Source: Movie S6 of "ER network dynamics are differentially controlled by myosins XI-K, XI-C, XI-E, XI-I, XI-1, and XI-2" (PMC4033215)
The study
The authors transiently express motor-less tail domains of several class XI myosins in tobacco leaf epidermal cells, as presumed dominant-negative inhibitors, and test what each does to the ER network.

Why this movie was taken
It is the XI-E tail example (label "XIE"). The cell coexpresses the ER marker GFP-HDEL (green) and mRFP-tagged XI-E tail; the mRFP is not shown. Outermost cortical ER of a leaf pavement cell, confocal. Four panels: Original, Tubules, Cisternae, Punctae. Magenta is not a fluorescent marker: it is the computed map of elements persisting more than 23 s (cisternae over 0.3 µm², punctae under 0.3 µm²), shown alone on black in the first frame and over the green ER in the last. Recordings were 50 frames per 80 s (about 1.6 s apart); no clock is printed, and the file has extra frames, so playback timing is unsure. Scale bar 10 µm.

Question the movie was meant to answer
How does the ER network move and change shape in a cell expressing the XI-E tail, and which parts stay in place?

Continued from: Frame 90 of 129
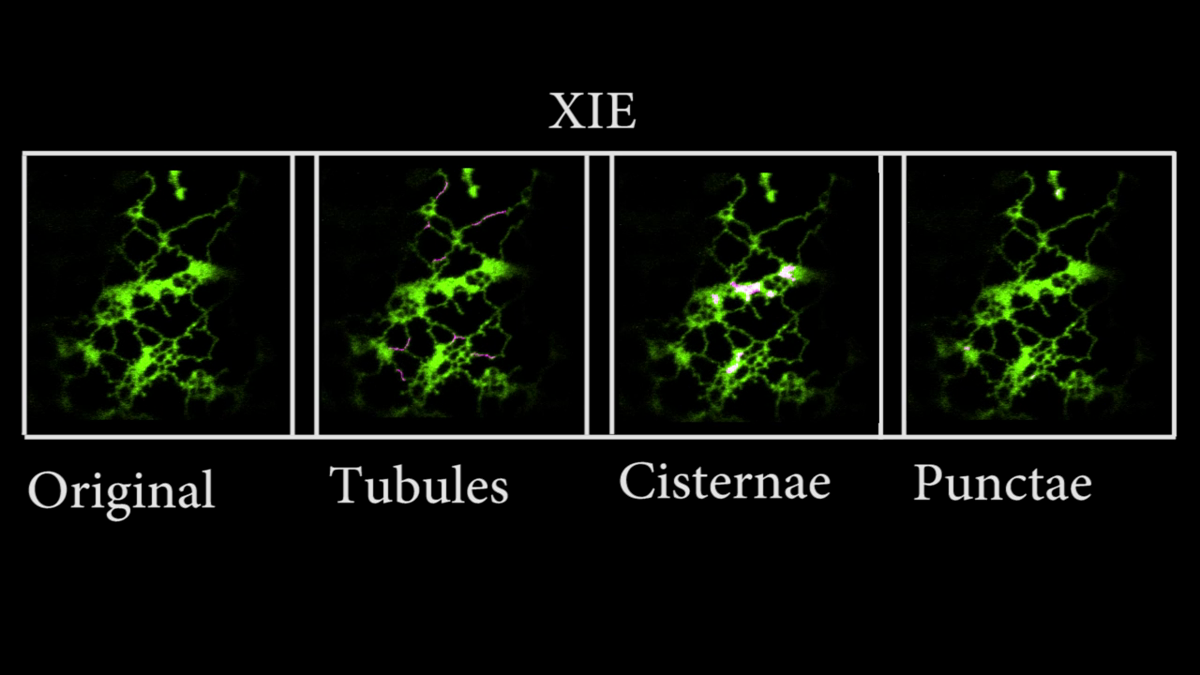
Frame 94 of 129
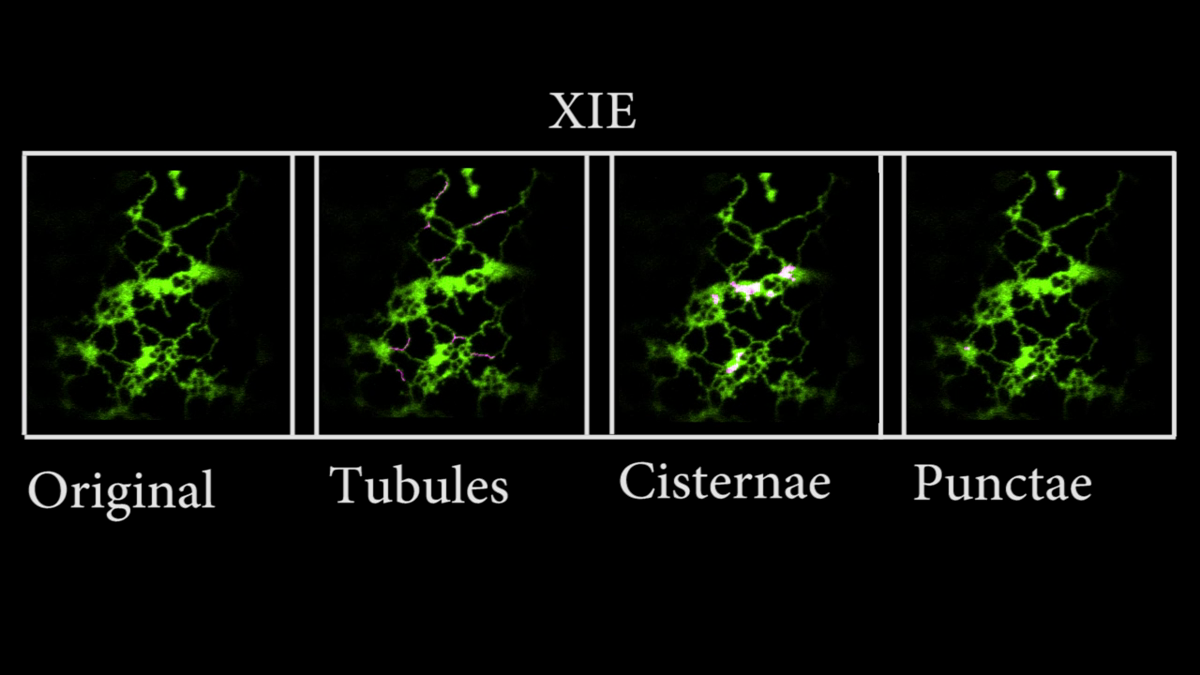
The ER splits its upper junction into two. The single bright node becomes two nodes about 1 µm apart joined by a short tubule, and the lower one is now the brighter. One pair of tubules has probably slid down along another, so that a junction of several tubules resolves into simpler ones. This is gradual sliding over a few seconds, not a break, because every tubule stays attached.

Just above the central cisterna, the slender loop on the tubule joining the band widens slightly with its attachments unmoved, the opposite of the narrowing beside the upper junction. Opening and closing at once in different places point to local control rather than a cell-wide pull or a uniform focus shift.

The dense ER changes little in these 3 s. The meshes between the two largest mapped cisternae, the lattice at the band's outer end and the rings of the lower patch keep their arrangement, with only small shifts of individual tubules. The free-ended tubule and long tubules hold, still without streaming.

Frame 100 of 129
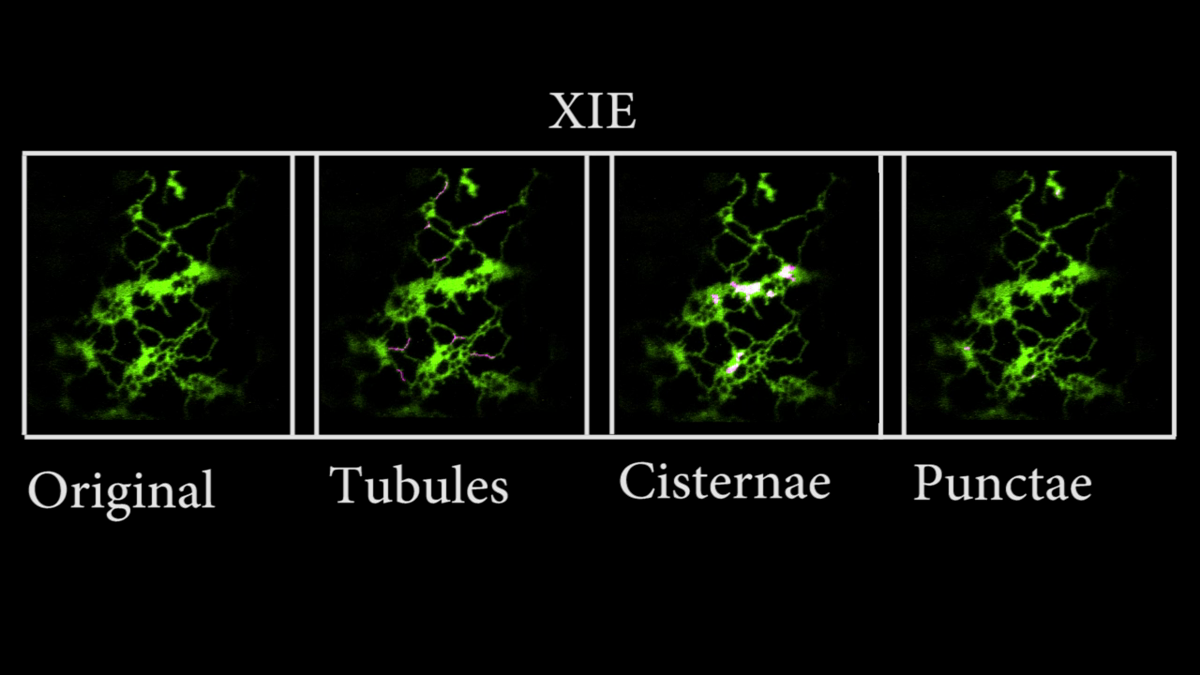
The ER converts the tubule rising from the lower patch into a paired track, the largest change to a long connection so far. The kinked strand straightens and doubles near its base in one image, and in the next is two nearly parallel tubules along most of its length, about 4 µm in some 3 s. At a micrometre or more per second this is fast for passive drift. A tubule may have been drawn out alongside the existing one by residual motor pulling, or the narrow mesh at the upper end may have been unzipped down to the patch. GFP-HDEL cannot separate these; the new membrane signal and the unchanged sharpness of neighbouring tubules argue against a focus change.

The isolated body near the top changes just as quickly: its upper mass slides down to join the lower one, and a faint side projection appears. Membrane here moves into a place that the map counts as lasting, so an occupied site need not hold the same membrane.

The dark mesh beside the lower cisterna stays wide, and in the middle band the largest mesh between the mapped cisternae shrinks. The free-ended tubule keeps its tip, and there is no streaming.

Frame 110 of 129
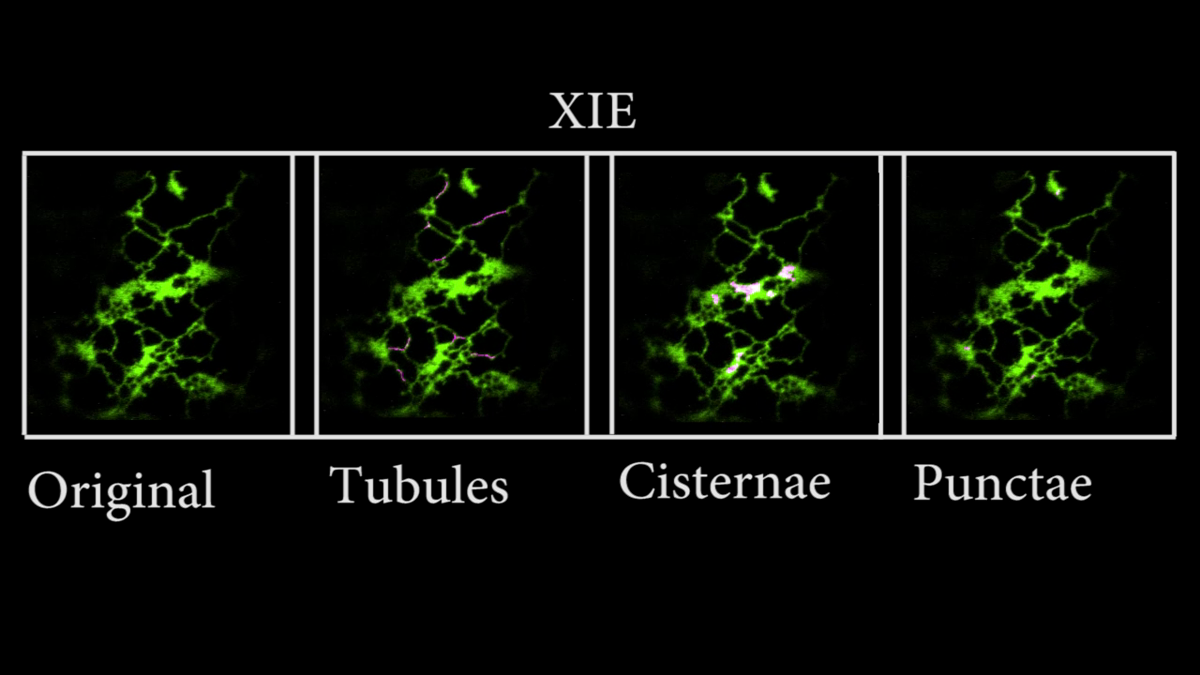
The ER largely undoes the paired track. On the tubule rising from the lower patch, the two parallel tubules narrow from the base upward into a slim strand, with a small loop left near the upper junction. They have probably zipped together under tension once a pull eased. The loop above the central cisterna also shrinks, by about half, so mesh closure is not confined to one place.

On the connection between the middle band and the lower patch, a tubule begins to slide off a kink where it had stayed since the start, leaving a short side stub whose tip remains at the old spot. The membrane at that tip is probably tethered while the rest of the tubule is free to move.

At the outer end of the middle band, the rounded rim of the lattice fades and breaks up, leaving the large mesh with a weak outer wall, as if membrane had been drawn toward the band. The isolated body, now one mass, settles about 0.7 µm from where its lower part had been, leaving its mapped punctum at its edge. The signal at the punctum in the lower patch falls by almost half, so a mapped site can empty for a time.

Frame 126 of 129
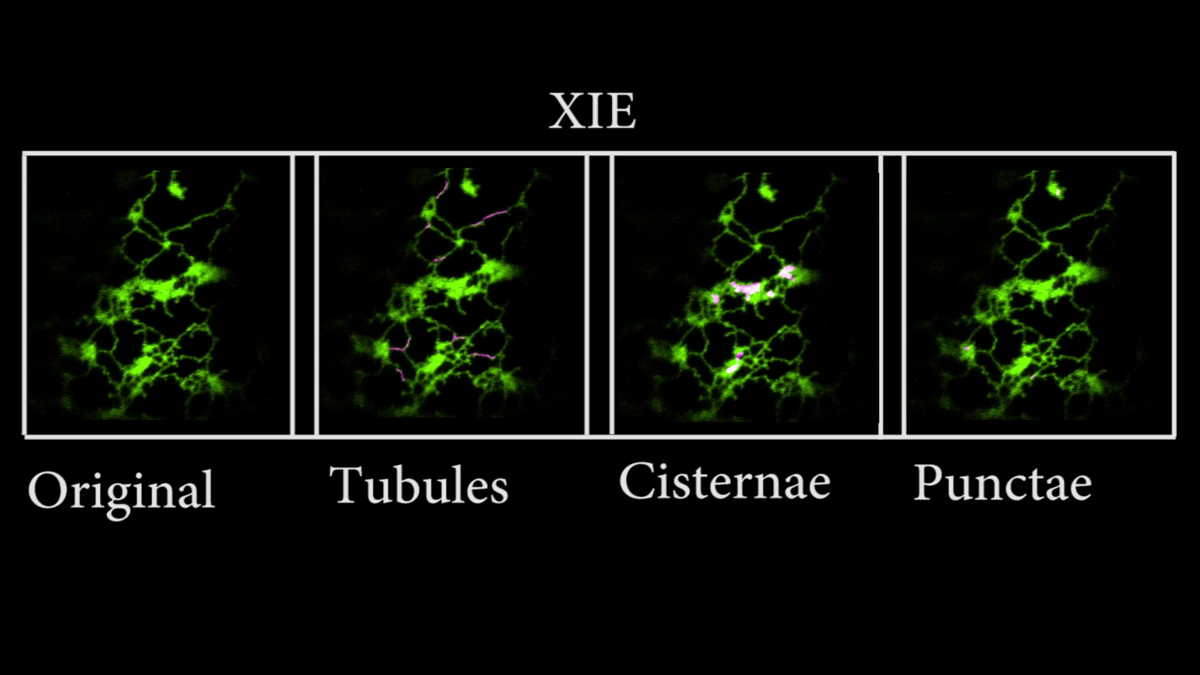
The ER adds a connection as well as closing meshes. Late in the interval, the mesh beyond the lower patch sends out a tubule that grows about 1.3 µm within one recorded image, some 0.8 µm/s, and by the next it spans the gap to a side spur on the neighbouring tubule. It has probably been pulled out by residual motors or along microtubules; fusion is suggested by the continuous lumen signal but not proved.

Elsewhere the tubules keep drawing together. The two nodes of the upper junction become one again, about a micrometre nearer the band than at the start, and the loop above the central cisterna zips shut. The side stub between band and patch lengthens to about 1 µm because its parent tubule moves away while the tip stays fixed, a good sign of a tether.

In the lower patch, the mapped cisterna retreats: its upper half opens into a ring, while its lower half stays a compact sheet. The rising tubule stays slim apart from a beaded mesh at its upper end, and the free-ended tubule bends near its tip without clear growth. There is still no streaming.

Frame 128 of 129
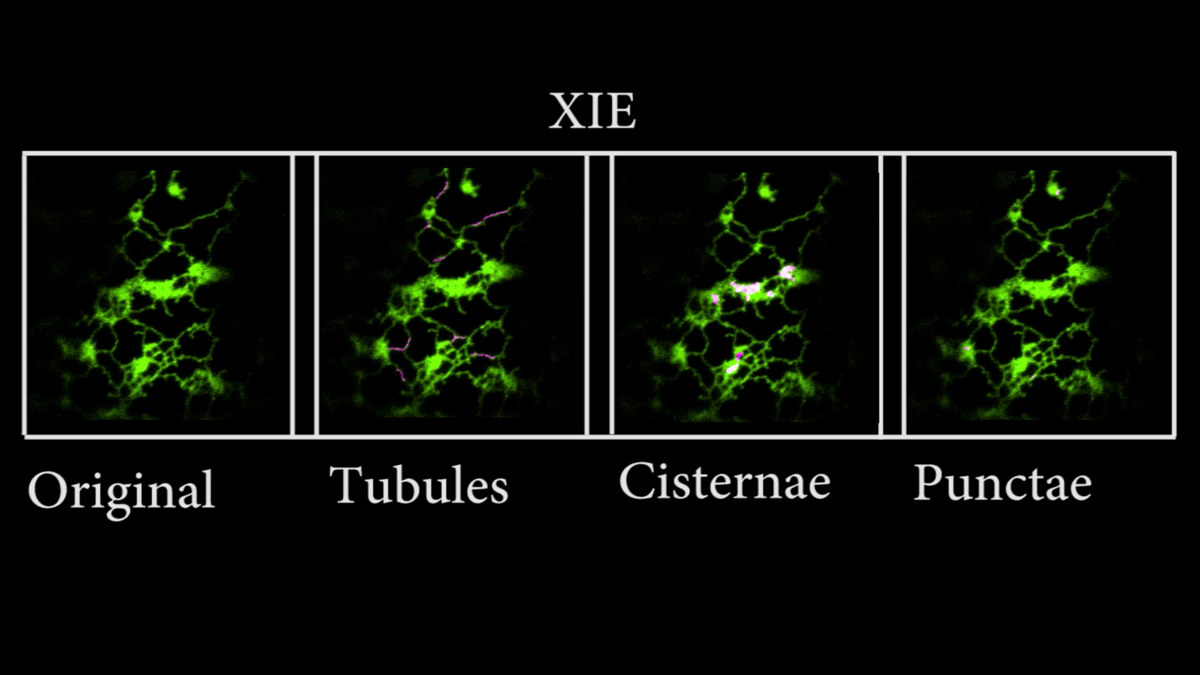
The ER is still remodelling in the last moments of the movie, about 1.6 s after the previous view, so the network never settles into a final state. The new tubule between the mesh beyond the lower patch and its neighbour is still there, though thinner and fainter, as a freshly formed link under tension might be; whether it would last is not shown.

In the lower patch, the mapped cisterna keeps withdrawing from its upper half, where a ring now stands open, while its lower half remains a filled sheet. Membrane is probably drawn into the sheet as tubules at its edge slide apart, a continuation of the last change rather than a new cycle.

The meshes between the two largest mapped cisternae stay open and these cisternae stay filled. The free-ended tubule and the side stub keep their tips. Even over this short step, sheet edges and young tubules change first, while tubule ends and filled sheets, probably anchored, hold. How much of this reflects the XI-E tail still needs the control cell.

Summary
The cortical ER in this cell is a connected network of tubules, meshes and small sheets. It changes form locally while its overall plan lasts. The opening holds one image; from frame 32 each recorded image fills two file frames, 49 in all, so each frame is about 0.8 s if the stated 80 s holds.

A swelling leaves the lower patch and travels outward along the tubule rising from it, reaching about 5 µm along its course by frame 64 and then dispersing. That tubule becomes a paired track at frames 98–102 and is slim again by 110. Small meshes close: a ring below the upper junction (frames 60–72) and a loop above the central cisterna, which shrinks from about 2.2 µm² to nothing by frame 120. At the end a new tubule bridges a gap (frames 122–126). The central cisterna stays filled throughout; the lower one stays largely filled until its upper half opens into a ring near the end. Long tubules persist, but the upper junction creeps more than 1 µm toward the band.

Membrane tension, residual myosin pulling and anchoring could together explain this. The persistence overlay is a fixed map, so its own immobility is not evidence of anchoring; at two of the three mapped punctae the signal dropped by about 40% for a time.

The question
In this XI-E tail cell, the ER moves by sliding and zipping of tubules, exchange between sheet and mesh, and short bursts along single tubules (up to about 0.5–1 µm/s, frames 36–40, 96–100 and 122–126), without long-range flow. What stays in place is a set of short tubule stretches, five cisternal sites in dense ER, and the tips of two free-ended tubules.

The movie alone cannot show whether the tail slows the ER. Against the companion control cell, this network changes more slowly: images 22 s apart correlate at 0.89 here and 0.55 in the control, apparent flow averages 0.06 against 0.13 µm/s, and the control has a streaming strand and moving sheets. The maps show five lasting cisternae (about 11 µm²) here and one (about 0.6 µm²) in the control. This fits slower remodelling and more persistent sheets, but it is one cell each, tail expression is not shown, and cells differ in mesh and region.

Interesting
1. The swelling moves one way along a tubule (frames 32–64), fast at first and then at about 0.1 µm/s. It could be pulled by remaining myosin or driven by tension. I am confident of the movement, not the cause. Labelled actin, and actin depolymerisation, would separate these.

2. Two tubule tips stay fixed while their bases move: the free-ended tubule below the band, and a side stub exposed when its tubule slid away (frames 104–128). Both tips are probably tethered. In other work SYT1 marks stable spots on relatively stationary ER [PMC5100027]. Confidence is moderate; a SYT1 or VAP27 marker and laser cutting at the base would test it.

3. A tubule can still extend about 1.3 µm in one image and join its neighbour (frames 122–126). In other work, tubules also extend where ER meets microtubules, even with actin depolymerised or without myosins XI-K, XI-1 and XI-2 [PMC5216105], so this need not be myosin. I am fairly confident of the extension, less of fusion. Labelled microtubules and photobleaching across the new link would test both.

